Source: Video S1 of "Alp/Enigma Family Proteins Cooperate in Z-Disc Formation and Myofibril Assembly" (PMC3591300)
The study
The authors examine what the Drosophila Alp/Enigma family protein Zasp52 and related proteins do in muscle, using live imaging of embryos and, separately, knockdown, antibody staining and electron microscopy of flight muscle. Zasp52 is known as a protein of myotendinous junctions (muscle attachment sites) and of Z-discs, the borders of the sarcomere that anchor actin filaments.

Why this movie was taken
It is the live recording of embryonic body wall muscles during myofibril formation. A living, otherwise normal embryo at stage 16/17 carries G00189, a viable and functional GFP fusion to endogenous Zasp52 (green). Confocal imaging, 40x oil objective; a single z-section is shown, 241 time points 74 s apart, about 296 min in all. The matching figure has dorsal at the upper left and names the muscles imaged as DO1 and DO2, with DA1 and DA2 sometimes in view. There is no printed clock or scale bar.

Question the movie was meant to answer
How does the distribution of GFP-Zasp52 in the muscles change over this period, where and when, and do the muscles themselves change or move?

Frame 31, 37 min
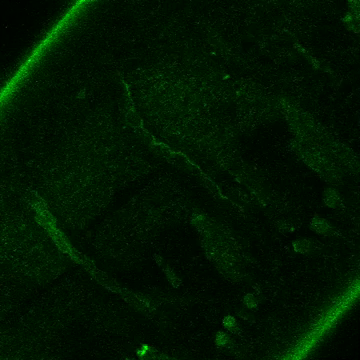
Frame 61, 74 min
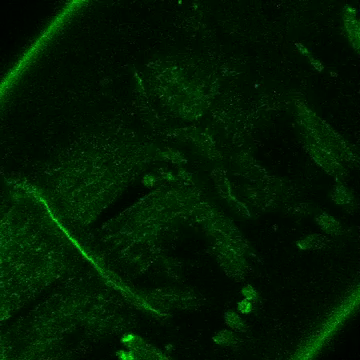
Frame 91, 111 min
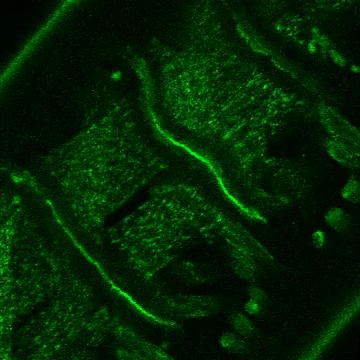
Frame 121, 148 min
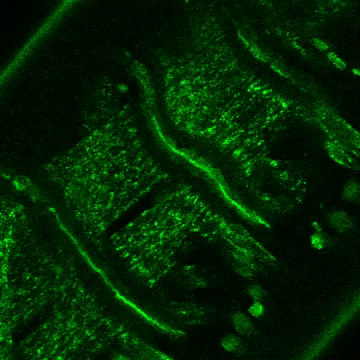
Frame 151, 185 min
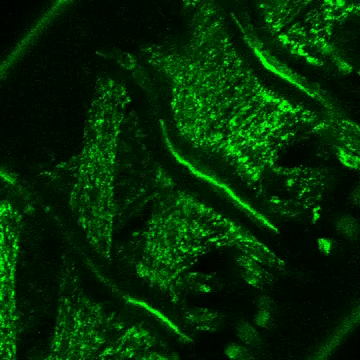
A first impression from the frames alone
A Zasp52-poor strip opens between the segment-border line and the muscle bodies as myofibrils assemble. Seen: in the early single-line views (16 and 33 min) the faint fibre haze runs almost up to the border line. At 75 min the separation is slight. From 101-126 min a dark strip flanks the line on both sides, and at 185-228 min it is clear and fairly even in width. The notes mention the strip only late and do not treat it as something that develops. Inference: cytoplasmic Zasp52 may be cleared from the muscle ends onto myofibrils; the last Z-disc may sit a fixed distance from the membrane; tendon cells may lengthen; or the line may be epidermal, with the real muscle ends at the clumps. The last reading would change which structure counts as the attachment. Alternative: brighter fibres make an existing strip visible, or the later planes are not at the same depth.

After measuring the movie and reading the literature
Muscle ends stay dim as Z-discs form
As the contractile fibrils of one fly embryo's muscles assemble, the tagged protein Zasp52 builds up much more along the muscle than in a narrow band beside the attachment line, a dim band the paper itself reports.

Tests that would settle the mechanism cannot be run: there is one embryo, one channel and one plane, with no membrane or tendon marker and no second movie. The finding itself is one of the paper's numbered results. The authors write that GFP-Zasp52 "is first cleared from the area next to the myotendinous junctions" and mark it at 74 min in Fig 1A.

In the movie Zasp52 begins as a faint haze in the dorsal oblique muscles plus a line at each segment border. Profiles across two borders, four sides in all, show the band beside the line becoming darker relative to muscle on 4 of 4 sides. The strip was below half the muscle signal in 1 of 89 early frame-sides and 204 of 302 late ones. The gap between DO1 and DO2, an empty control in the same images, was visible at 16-34 min, so an equally empty strip would not have been missed early.

Several measurements cut against the first reader's wording. At 90-150 min the strip is deep on the right sides (58 of 76) but not on the left (9 of 77). A shallower strip was detectable from the start on border B, in 33 of 44 frames on its left. Its outer edge hardly moves, so it deepens rather than opens. Its absolute signal rises on all four sides, while muscle rises about 4-9-fold. "Cleared" is thus best read as lagging accumulation; net removal is not shown, and removal from cytoplasm cannot be told from failure to recruit.

The likely anatomy is ordinary. Late in the movie the first cluster row lies 27-30 px from the border, and rows are spaced by a median of 24 px, with weak peaks that still exceed a shuffled null in 68 of 75 frames. If the junction acts as the terminal Z-line, the strip is the span of the first sarcomere. This is inference. The paper states that initial cluster spacing already matches final sarcomere length, which fits a strip of nearly constant width.

A tendon or epidermal origin is unlikely, because early haze runs close to the line and the authors identify it as the junction, citing integrin co-localisation. Depth changes could explain part of the difference between sides, though Fig 1B shows the setback in two planes.

The nearest other paper opened, PMC6092120, describes muscle-end anatomy, not this strip. What is left as new is a small quantification in one embryo, so interest is low.

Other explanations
1. A pre-existing dim strip is revealed by brighter fibres. About 15% as a full account. For: strip detectable early on B left (33/44 frames), width nearly constant, strip signal never falls overall. Against: the normalised ratio falls on 4 of 4 sides, and 1 of 89 early frame-sides against 204 of 302 late ones lie below 0.5.
2. Depth change or muscle tilt. About 7% as a full account. For: planes shift with contraction and sides differ in timing. Against: 4 of 4 sides change in the same direction; Fig 1B shows the gap in two planes 1 µm apart at 122 min. Not excluded without stacks.
3. The line is epidermal or tendon cells lengthen. About 3%. For: no marker was imaged. Against: early haze runs close to the line, and the paper names it the myotendinous junction and cites integrin co-localisation. The 0.1-0.5 µm membrane-to-sarcomere distance in larval muscle is only indirect.

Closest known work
PMC3591300 (source; opened): same strip, same embryo. Left as new: only the measurement that the strip's signal rises less rather than falling, and its size relative to row spacing.
PMC6092120 (opened, passages): flight-muscle ends have a modified terminal Z-line, about 1 µm from membrane to first sarcomere against 0.1-0.5 µm in larval muscle; related anatomy, no embryonic Zasp52 strip in passages read.
PMC5413901 (opened, passages): attachment proteins under altered contractility in embryos; no strip in passages read.
PMC2987826 and PMC10323237 (not opened, search openings only): sarcomere or Z-disc assembly; no strip mentioned.

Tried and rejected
Long-chord border traces slipped and were replaced. Net loss from the strip was sought: medians rise on 4 of 4 sides; only best-focus averages on the right sides end near their start (B 14.9 to 14.0, A 12.6 to 13.3). Widening was sought and not consistently found. The first ratio series on B left is non-monotonic (1.05 at 117 min), and A left goes back up from 0.23 at 230 min to 0.45 at 289. Micrometre widths are not given, because the Fig 1A and 1B scale bars did not give me a consistent calibration.

